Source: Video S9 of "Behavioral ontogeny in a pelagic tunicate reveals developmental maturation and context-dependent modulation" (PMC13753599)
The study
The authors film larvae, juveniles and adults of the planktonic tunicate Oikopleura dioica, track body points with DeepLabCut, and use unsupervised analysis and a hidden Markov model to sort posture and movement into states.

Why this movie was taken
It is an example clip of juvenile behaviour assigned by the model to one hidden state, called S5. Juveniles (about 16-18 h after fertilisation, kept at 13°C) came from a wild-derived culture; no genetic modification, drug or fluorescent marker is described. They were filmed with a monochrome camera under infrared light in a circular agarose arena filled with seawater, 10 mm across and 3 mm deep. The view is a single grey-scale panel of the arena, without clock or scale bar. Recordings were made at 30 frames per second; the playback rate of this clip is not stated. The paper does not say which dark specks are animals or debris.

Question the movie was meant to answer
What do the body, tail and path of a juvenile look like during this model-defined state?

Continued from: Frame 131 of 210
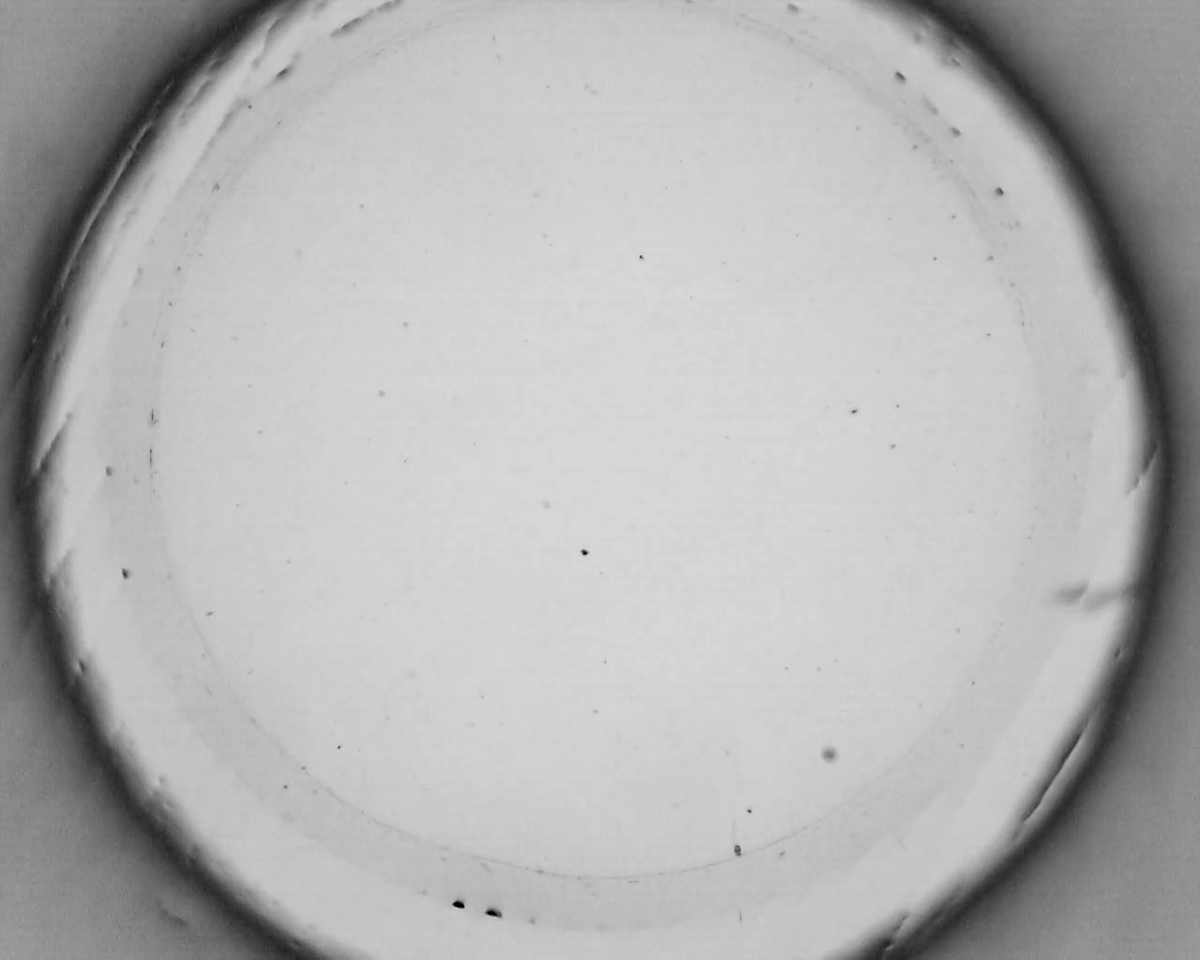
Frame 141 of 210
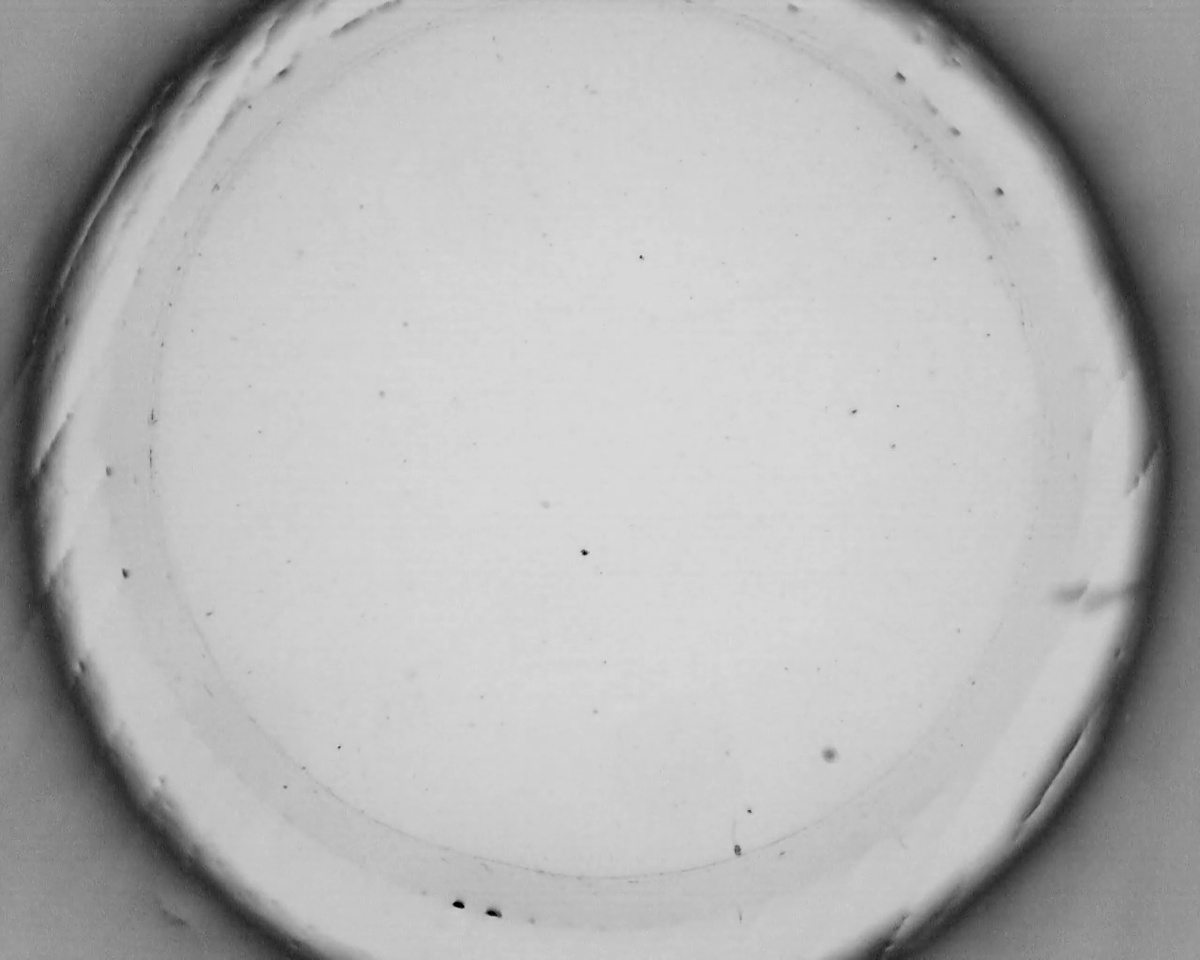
The juvenile drifts about 3 µm further toward the arena centre over these ten frames, about 0.3 s if they are consecutive recording frames, with no tail beat. In 4.7 s since the first frame it has moved about 35 µm and its trunk axis has turned by roughly 5°, while the compact speck near the arena centre and the two dark bodies on the rim have not moved.

The small specks near the animal do not drift with it. A beating tail pushes water, which could carry loose particles, so this is weak support for a still tail; it is weak because specks stuck to the agarose would not move in a current. For the same reason, a slow current in the water above the floor could be carrying the animal and would not show elsewhere.

Its caudal motor neurons are probably still not driving alternating contraction of the tail muscle bands, so S5 continues to look like quiescence here.

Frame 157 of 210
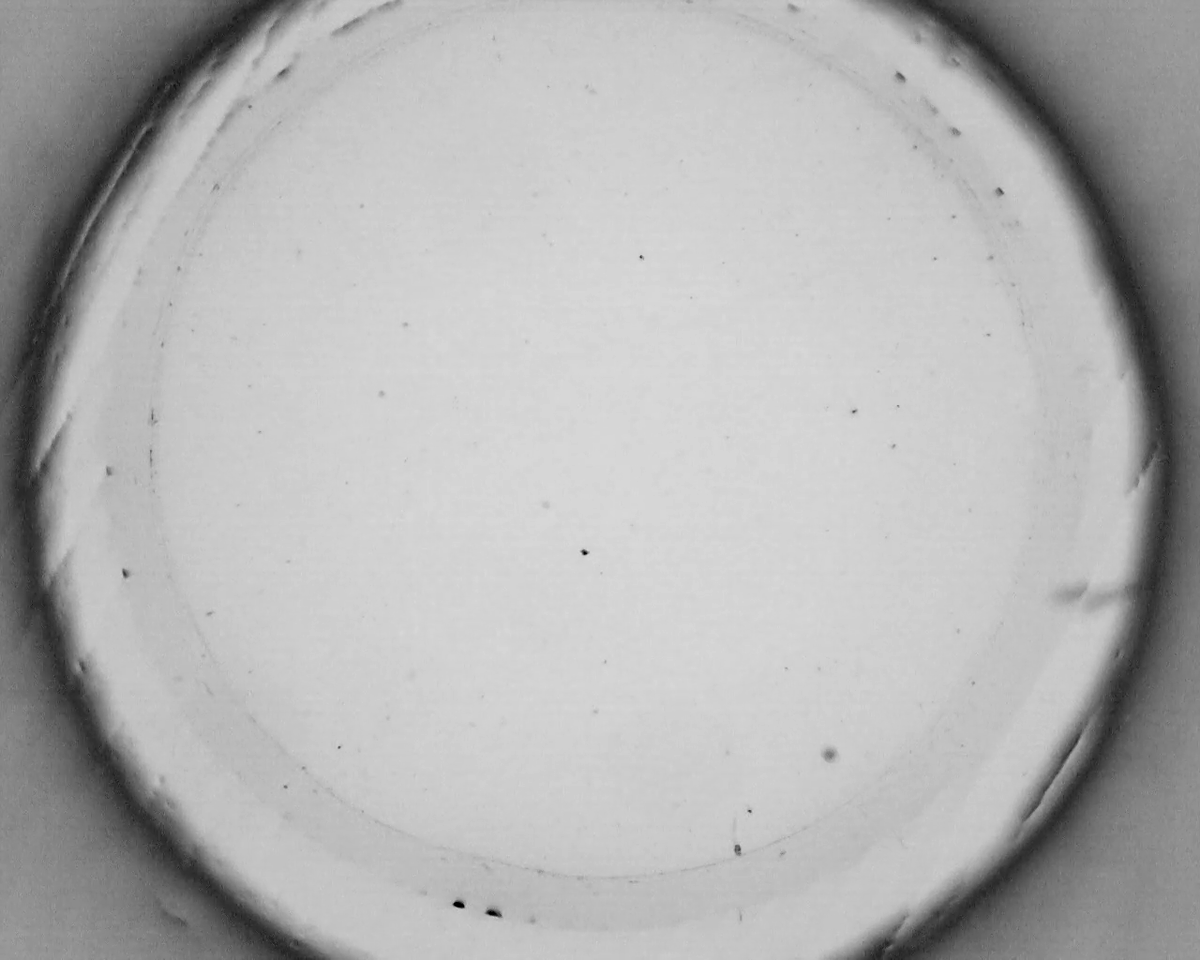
The juvenile still does not swim but drifts about 5 µm toward the arena centre over these 16 frames, about 0.5 s if they are consecutive recording frames. The compact speck near the arena centre and the two dark bodies on the rim stay fixed.

The outer half of the tail is now somewhat clearer across the interval as a whole, even though its tip is hard to see at the end. It probably continues to turn into focus as the animal tilts. The tail also looks very slightly bowed, with its outer part leaning to one side, and it holds this shape instead of swinging back.

A held bow could be steady muscle tone, the tail's resting curve seen from a new angle, or slow water drag. None of these needs rhythmic drive from the caudal motor neurons, so S5 still reads as quiescence, with drift and slow turning.

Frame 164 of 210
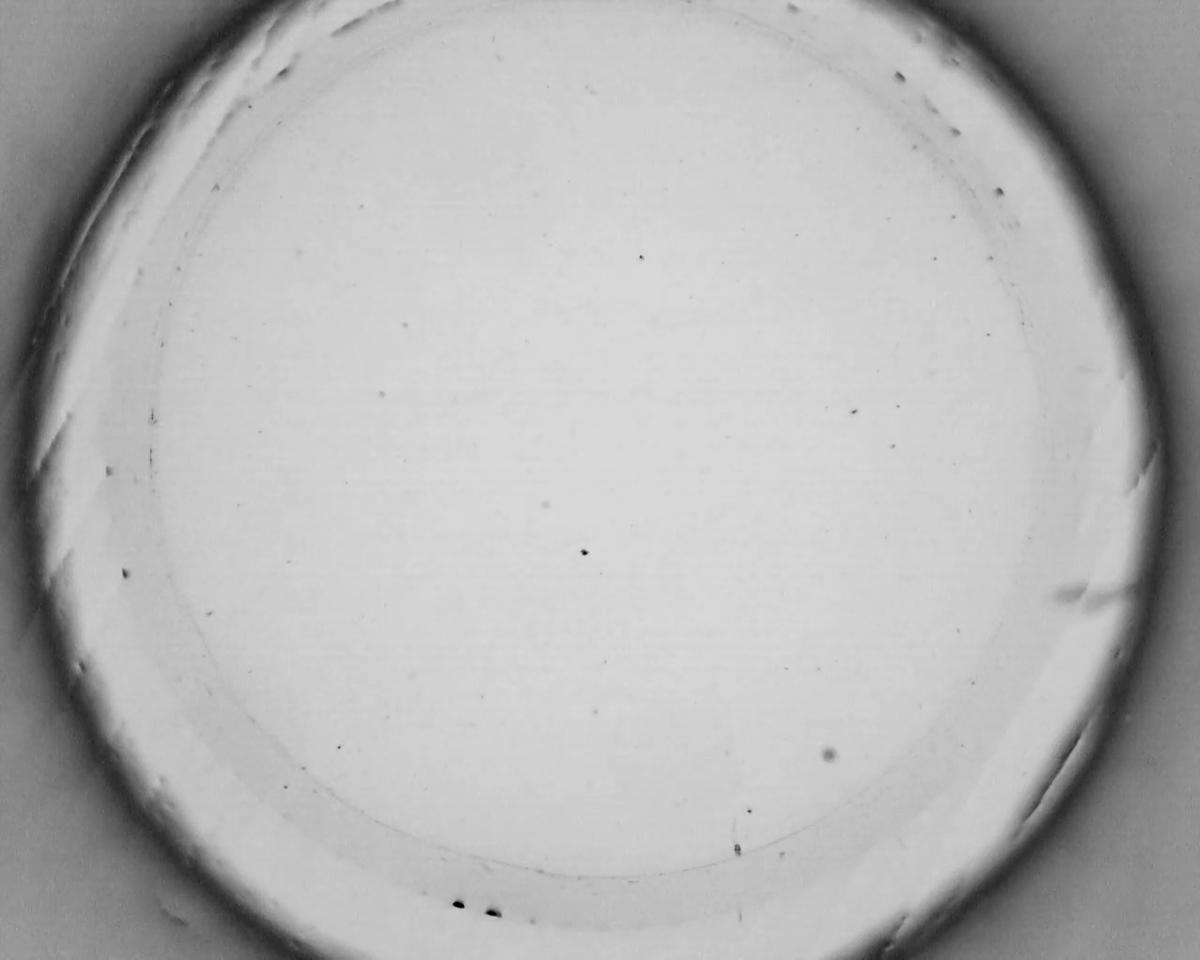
The juvenile drifts about 2 µm more over these seven frames, about 0.2 s if they are consecutive recording frames, and shows no tail beat. The compact speck near the arena centre and the two dark bodies on the rim do not move.

The tail is gently bowed, its outer part leaning about 10 to 20 µm to one side over a length of roughly 0.25 mm. The bow is present throughout the interval, so it is a held curve and not a stroke. It may come from steady tone in one muscle band, or simply from the tail's resting curve coming into view as the animal turns.

The tail is producing no visible thrust, probably because the caudal motor neurons are not driving alternating contraction. So short an interval adds little else to the quiescent reading of S5.

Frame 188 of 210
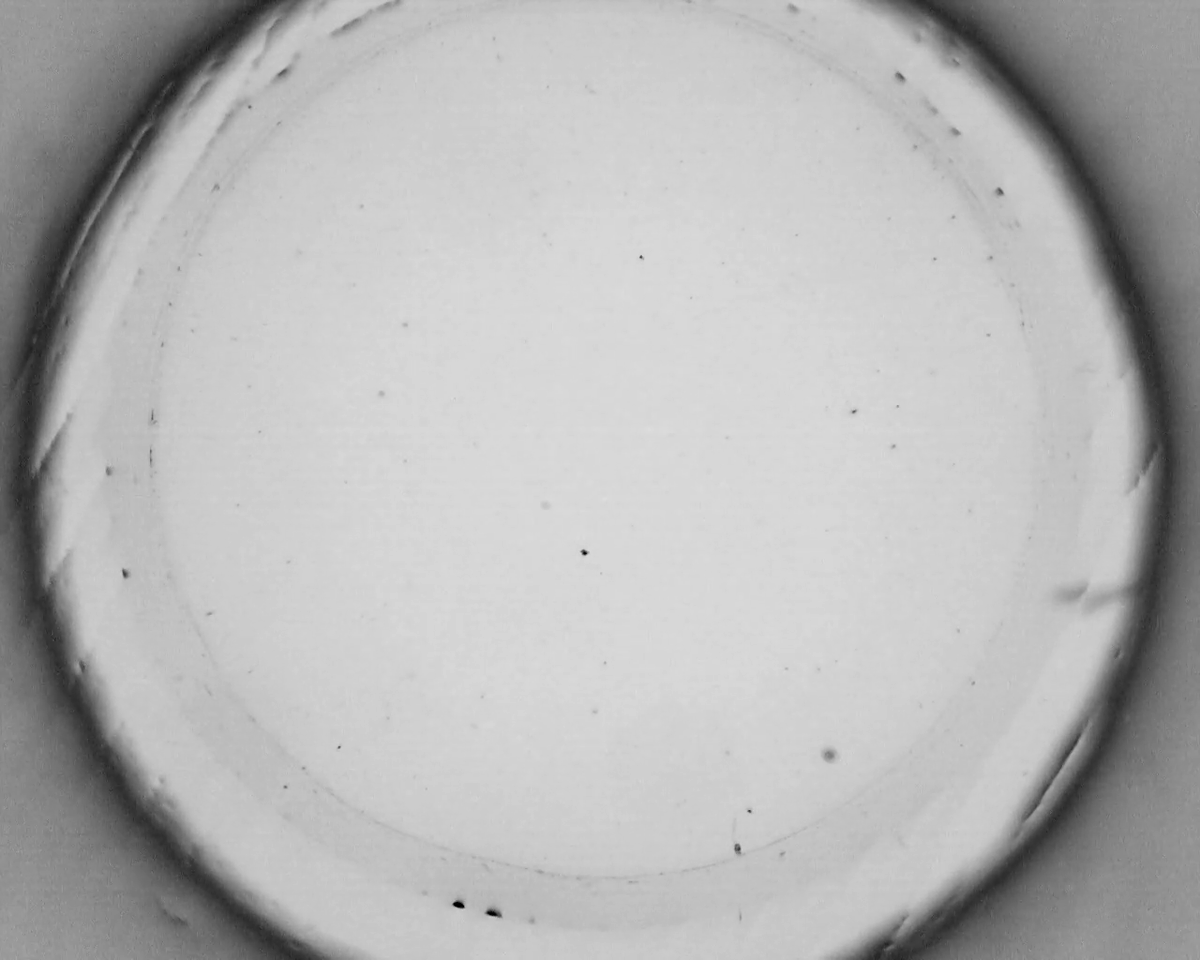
The juvenile keeps drifting without swimming: over these 24 frames, about 0.8 s if they are consecutive recording frames, the trunk creeps about 7 µm toward the arena centre, while the compact speck near the centre and the two dark bodies on the rim stay fixed. The trunk outline shortens by about 7%, and its end away from the tail grows paler, so the animal is probably still tilting in the water.

The tail keeps its gentle bow and stands out more clearly than in the first seconds, but it does not beat. The held curve again points to steady tone or a resting shape, not to rhythm.

The total drift since the first frame is about 50 µm in 6.2 s. The caudal motor neurons are probably still not driving alternating contraction of the tail muscle bands, so S5 is a quiescent state here, with any bouts spaced by more than several seconds.

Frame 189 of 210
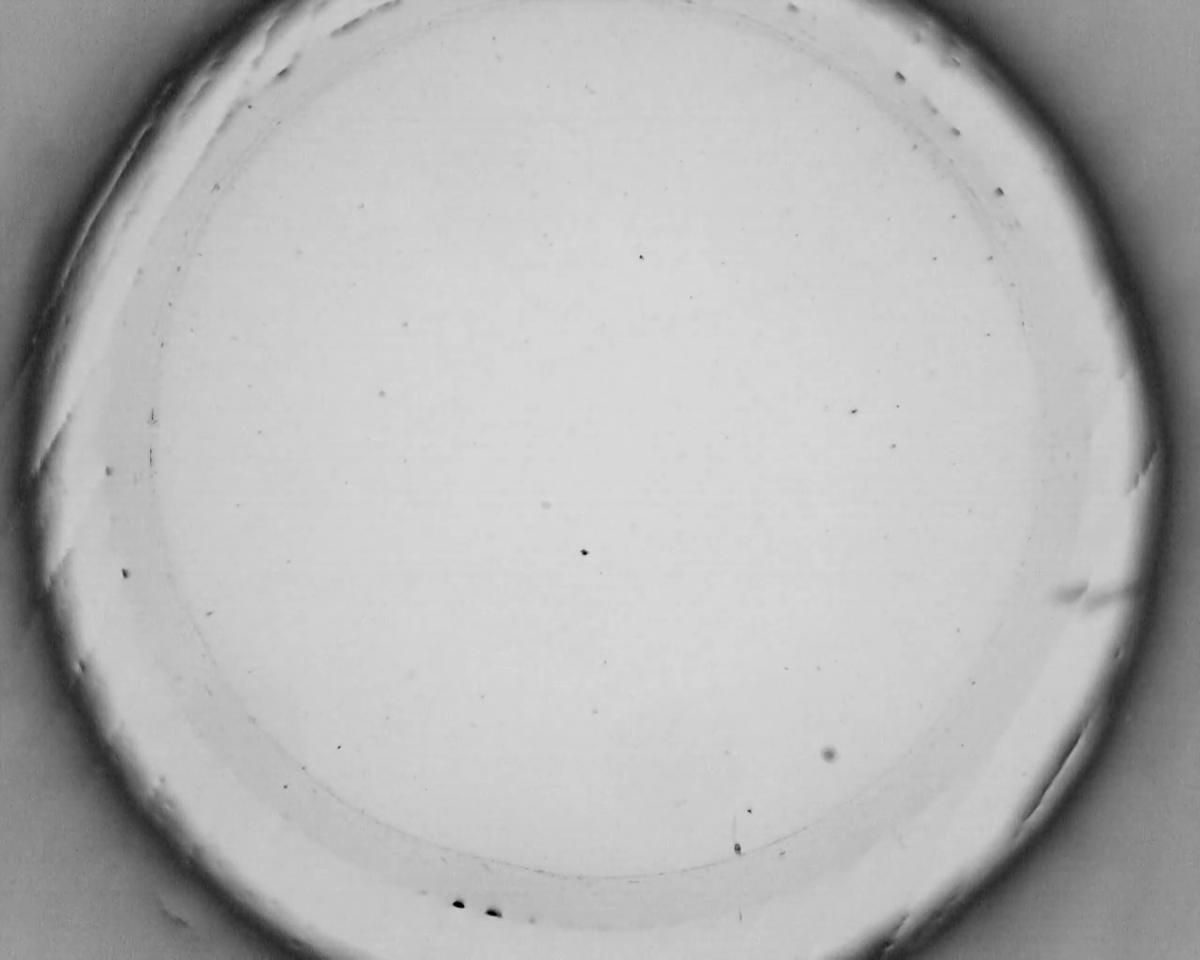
The juvenile shows no visible activity over this single step, about 33 ms if these are consecutive recording frames. The trunk, the bowed tail and the other specks keep their place and outline, and only the faintest specks differ, by no more than the usual compression flicker.

The slow drift is too small to register in one step. The tail muscle bands are still producing no resolvable stroke or thrust, probably because the caudal motor neurons are not driving a rhythm, and the step adds almost nothing to the quiescent reading of S5.

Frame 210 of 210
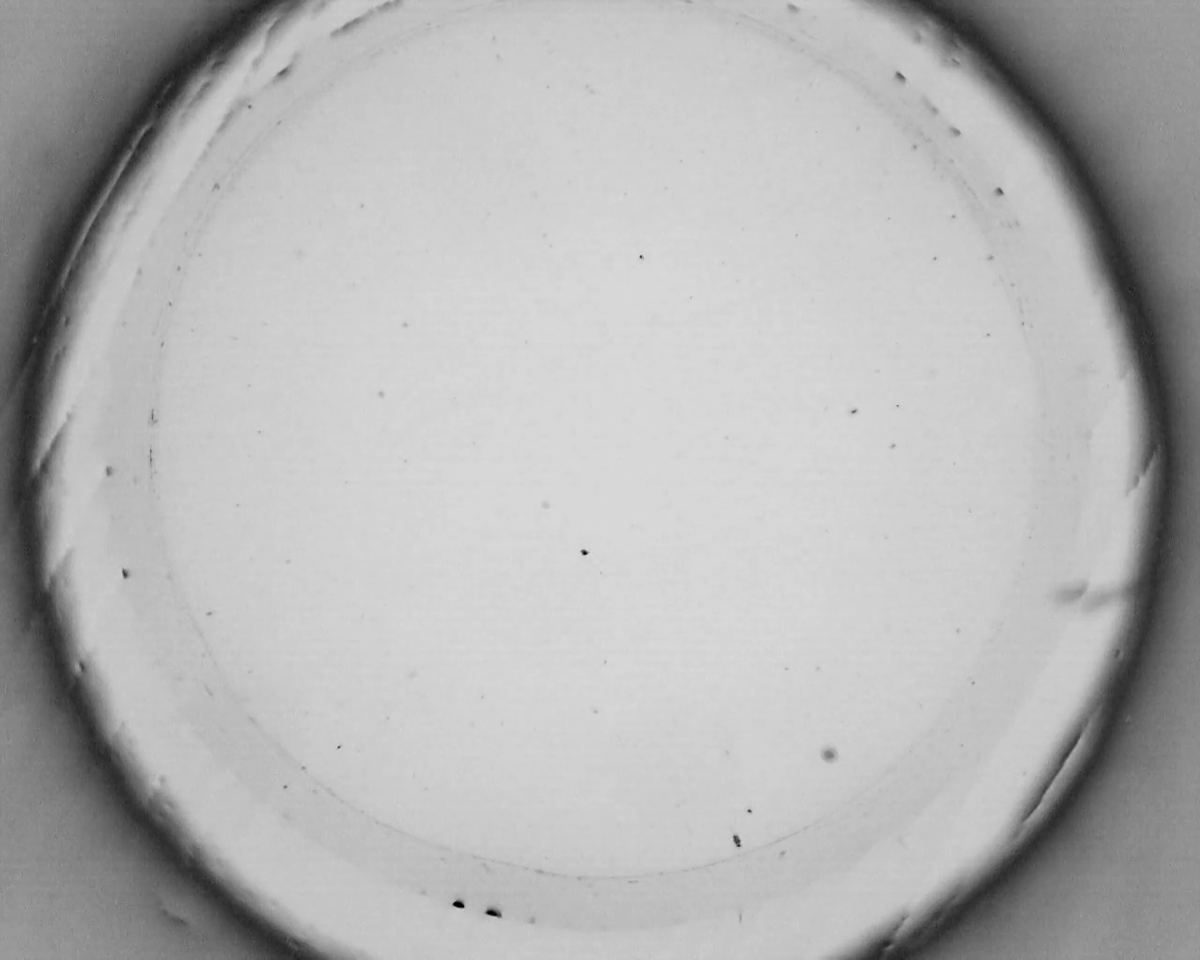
The juvenile fires a sudden tail stroke, which settles that the body near the lower rim is the animal and its thin line the tail. Through frame 208 it drifts slowly with the tail extended and gently bowed. One frame later, about 33 ms if these are consecutive recording frames, the tail is bent into a sharp hook folded across the tail-side end of the trunk, and the trunk has jumped about 60 to 80 µm toward the arena centre, or roughly 2 mm per second. In frame 210 the trunk has turned by nearly 10° and the tail no longer shows at full length. The other specks do not move, so a current or stage shift is unlikely.

A burst from the caudal motor neurons probably contracted the muscle band on one side of the tail, bending the notochord. The trunk moves toward the side where the tail lay, as expected if a strong bend pulls the two together before forward swimming starts. Two frames cannot show whether this is a single flick or the first stroke of a bout.

S5 here is mostly a drifting pause of about 6.9 s; the stroke could be part of S5 or the exit from it.

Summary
A juvenile *Oikopleura* swims by alternately contracting two tail muscle bands around a notochord, driven by motor neurons of the caudal ganglion and nerve cord (known from other work). Here the animal is the body near the lower rim with a thin line, its tail. From 0 to about 6.9 s (frames 1–208, if played at the recording rate) it does not swim. Its trunk creeps 50–60 µm toward the arena centre, at about 8 µm per second, turns by about 8°, and first lengthens and then shortens in outline, while every other speck stays fixed. The tail becomes clearer and gently bowed but never beats. Between frames 208 and 209 the tail snaps into a hook and the trunk jumps 60–80 µm; by frame 210 the trunk has turned further.

The identification is supported by a neighbouring juvenile clip of the same recording, which overlaps this one. There the same body swims to this spot, trunk first, and stops about 6 s before this movie begins. The pause between bouts thus lasted about 13 s. The central speck and rim bodies are probably debris.

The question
The movie answers largely. During this S5 example the path is almost nil: a slow, one-way creep near the rim, ended by one abrupt jump. The trunk is compact and tilts slowly. The tail is extended, nearly straight at first and slightly bowed later, without beating. S5 here looks like quiescent drifting with slow postural change, not sustained swimming. One clip cannot show whether the final stroke belongs to S5 or ends it. The overlapping clip, which ends just before the stroke, illustrates another model state by file order, so most of these frames are not unique to S5.

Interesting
First, the trunk creeps and tilts while the tail holds still. Slow water movement, settling or a pivot on a light contact could cause this; weak tail tone is possible. I am confident in the creep but not its cause. A side view and comparison with immobilised juveniles would separate these.

Second, the tail stroke begins within one frame after seconds of quiet, without visible external trigger. A spontaneous motor burst is likely but a guess. Another juvenile clip shows a resting animal briefly curl its tail and then relax again, so a stroke need not start a swimming bout. Faster recordings with calcium imaging of caudal motor neurons could test this.

Third, the first jump goes toward the side where the tail lay, although juveniles in the other clips swim trunk first. Recoil from the sharp bend is the simplest explanation. A few more frames would show which way it then swims.

